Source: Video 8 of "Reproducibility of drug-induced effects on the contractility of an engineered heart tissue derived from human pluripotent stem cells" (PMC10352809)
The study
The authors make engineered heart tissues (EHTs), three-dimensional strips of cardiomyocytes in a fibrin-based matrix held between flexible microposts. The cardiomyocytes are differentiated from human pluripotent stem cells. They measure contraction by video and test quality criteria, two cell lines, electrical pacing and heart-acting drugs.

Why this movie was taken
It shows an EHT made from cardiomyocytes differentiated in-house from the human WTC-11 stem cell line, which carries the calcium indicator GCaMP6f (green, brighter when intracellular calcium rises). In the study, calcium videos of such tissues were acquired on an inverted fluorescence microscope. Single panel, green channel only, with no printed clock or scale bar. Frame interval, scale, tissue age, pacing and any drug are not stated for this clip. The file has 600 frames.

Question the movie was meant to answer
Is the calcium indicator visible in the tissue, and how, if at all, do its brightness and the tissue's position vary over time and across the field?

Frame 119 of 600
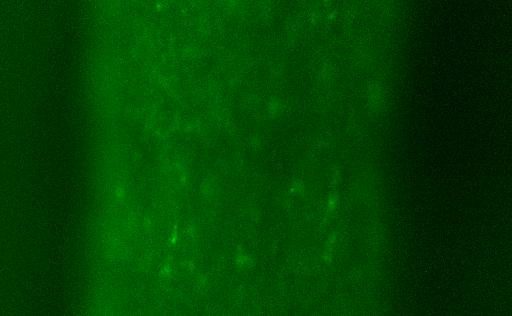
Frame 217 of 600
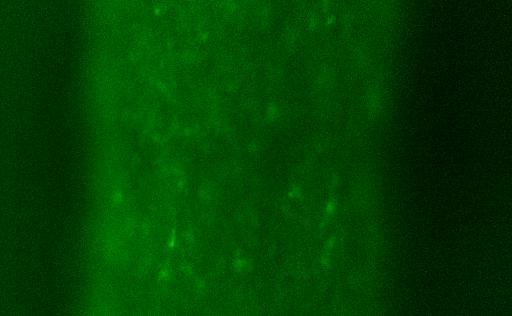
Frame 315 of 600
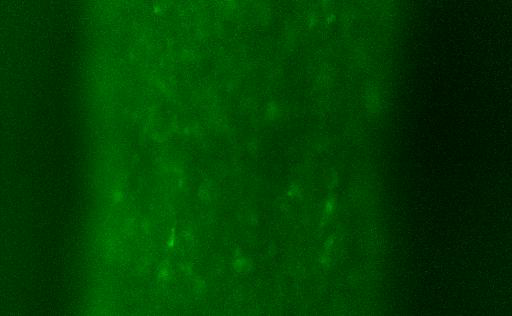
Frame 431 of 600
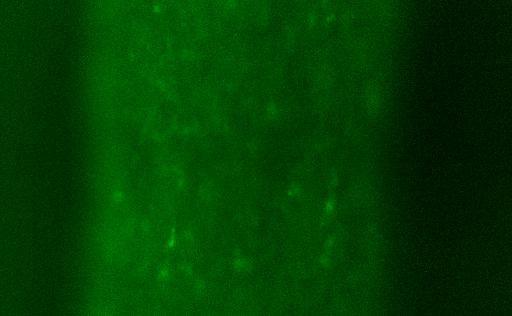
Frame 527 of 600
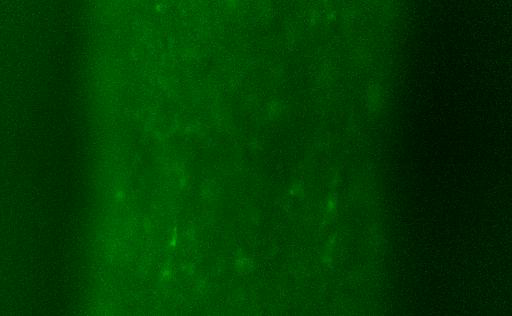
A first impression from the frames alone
Tissue motion switches from preceding its own calcium rise to following it, with no missed beat. In early beats the cells are already carried far along the strip while GCaMP6f is still close to rest. At frame 69 the round marginal cell has made roughly two thirds of its trip (by eye) in a dim tissue. At frame 479 the tissue is brighter but that cell has covered only about half of its path. The kymograph shows the same reversal: early calcium streaks begin at an already displaced position, and later ones begin at the resting position and then travel. Cells cannot shorten actively before their own calcium rises, so the early movement is probably passive, pulled by tissue outside the field that contracts first. Loss of this pull suggests that the order of activation along the tissue changed during uninterrupted beating, perhaps because a different pacemaker site took over. A change in mechanical load or attachment outside the field is the main alternative. If real, it matters for drug assays: displacement in one stretch would depend on the activation site as well as on the contractility of its cells.

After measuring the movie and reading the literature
Heart tissue changes activation order while still beating
Early in an unbroken run of beats, one lab-grown strip of human heart muscle stopped moving ahead of its own calcium signal and began moving after it, just as calcium changed from rising almost together across the visible strip to rising first at the right side; a new trigger site outside the view is likely but was not seen.

The tests that would prove a new trigger site, mapping with both posts in view and pacing from each end, cannot be run on this movie. What follows concerns one tissue and one switch.

The strip beats 31 times without a pause, yet its beats are of two kinds. In beats 2-6 the lower end is swept along before its own calcium has half risen, overshoots, and on relaxation is dragged past its resting place. From beat 9 the same cells move after their calcium. In 10 of 10 tracked blocks the mean lag changes sign; motion leads in 47 of 50 early block-beats and follows in 219 of 220 late ones. The change is graded over beats 6-8, frames 109-150; beat 1 is milder and the upper right switches first. The first reader's by-eye figures were overstated: at frame 69 calcium was a third up and the marginal cell had gone 36% of its way. The reversal stands.

Did activation order change? Over 32 overlapping blocks, early calcium rises almost together from left to right; later the right side leads by nearly 0.2 frame per 100 pixels, on the same beats, also in local contrast. Uneven glow does not fake this slope: a synchronous signal in a camera-fixed glow, read at the real tracked positions, changes it by 0.002 against a measured 0.171. Single-block shifts are less safe.

Did cells ever shorten before their calcium? Differences in displacement isolate shortening inside the field. It follows local calcium in 10 of 10 block pairs, 50 of 50 early and 218 of 220 late pair-beats, although its delay fell by 0.2-0.3 frame in three pairs. The early lead is therefore bulk transport from outside the field, as the reader proposed.

What remains inferred is the cause. The along-strip calcium order, which should show a lower-end origin, is ambiguous. The rhythm speeds up, 19.9 to 19.0 frames, but after the switch and gradually. A faster focus taking over, from another focus or from field pacing, fits best; a load change fits the motion but not the calcium order. Three brightfield movies show no step in post timing, a weak control.

The source figures and tables that treat calcium give averages from one region. Site-dependent calcium order in such tissues (PMC8828044) and changing driving sites in rat monolayers (PMC4452796) are published. This is a new case of known behaviour; its practical point is that local motion, and its delay from calcium, can change without much change in local shortening.

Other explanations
1. Load, attachment or slippage change outside the field (about 10%). For: could change bulk motion; rate change comes after the switch. Against: would not readily re-order calcium; in-view shortening amplitude nearly unchanged (20.6 to 19.5 px) and lower blocks return to the same rest position.
2. Uneven glow plus sideways motion fakes the calcium order (about 2% for the field-wide slope). For: for single blocks the control gives up to +0.15 frame shift, which matches most of the shift in the left block L (-0.02 to +0.20), and the marginal cell shifts less in contrast (-0.10) than in brightness (-0.32). Against: the field-wide slope is not reproduced.
3. Tracking artefact (about 3%). Against: two templates show the same overshoot; scores mostly 0.75-0.9. The top block scores only 0.5-0.67 and top-right clips at 32 px.
4. Repeated or spliced frames, sampling phase (about 1%): checks. Late lag correlates weakly with phase, r 0.14-0.47.
5. Change in local excitation-contraction coupling as the whole cause (about 4%). For: the 0.2-0.3 frame fall in in-field lag in three pairs. Against: that fall is opposite in direction to the displacement change. Blue light could have provoked the new focus: baseline falls 82.9 to 70.6 over the first beats. Possible trigger, untested.

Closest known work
Nearest, passages read: PMC8828044. Human fibrin EHTs with GCaMP6f paced from one end show a calcium wave along the strip (about 50 ms, 0.16 m/s), whole-field pacing an almost instantaneous signal, and both posts move together either way. The text expects some irregularity and dyssynchrony in spontaneous spread. Same: tissue, sensor, activation site sets calcium order. Left as new: an unprompted switch within one recording, and the reversed local motion-calcium lag that reports it.
PMC4452796, passages read: rat monolayers on glass or PDMS with 1.3 to 2.8 driving sites taking turns. Same: driving site changes spontaneously. Differs: flat rat cultures, no motion.
Abstracts only: PMC7770336, sinoatrial leading site moves with rate; PMC10716988, early shortening and rebound stretch in early-activated wall; PMC5754453, calcium and motion together in iPSC cardiomyocytes.

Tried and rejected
Peak templates with ±14 px search clipped; replaced by rest templates with ±32 px. Raw fixed-band calcium lags not trusted; redone with motion correction, contrast and a synthetic leakage control. Along-strip calcium order as evidence: measures disagree in early sign, no claim. Regular early intervals as proof of pacing: noise too large. Post timing in other movies as control for activation order: weak, since posts move together even under one-ended pacing. Conversion to ms or velocity: time base unknown.

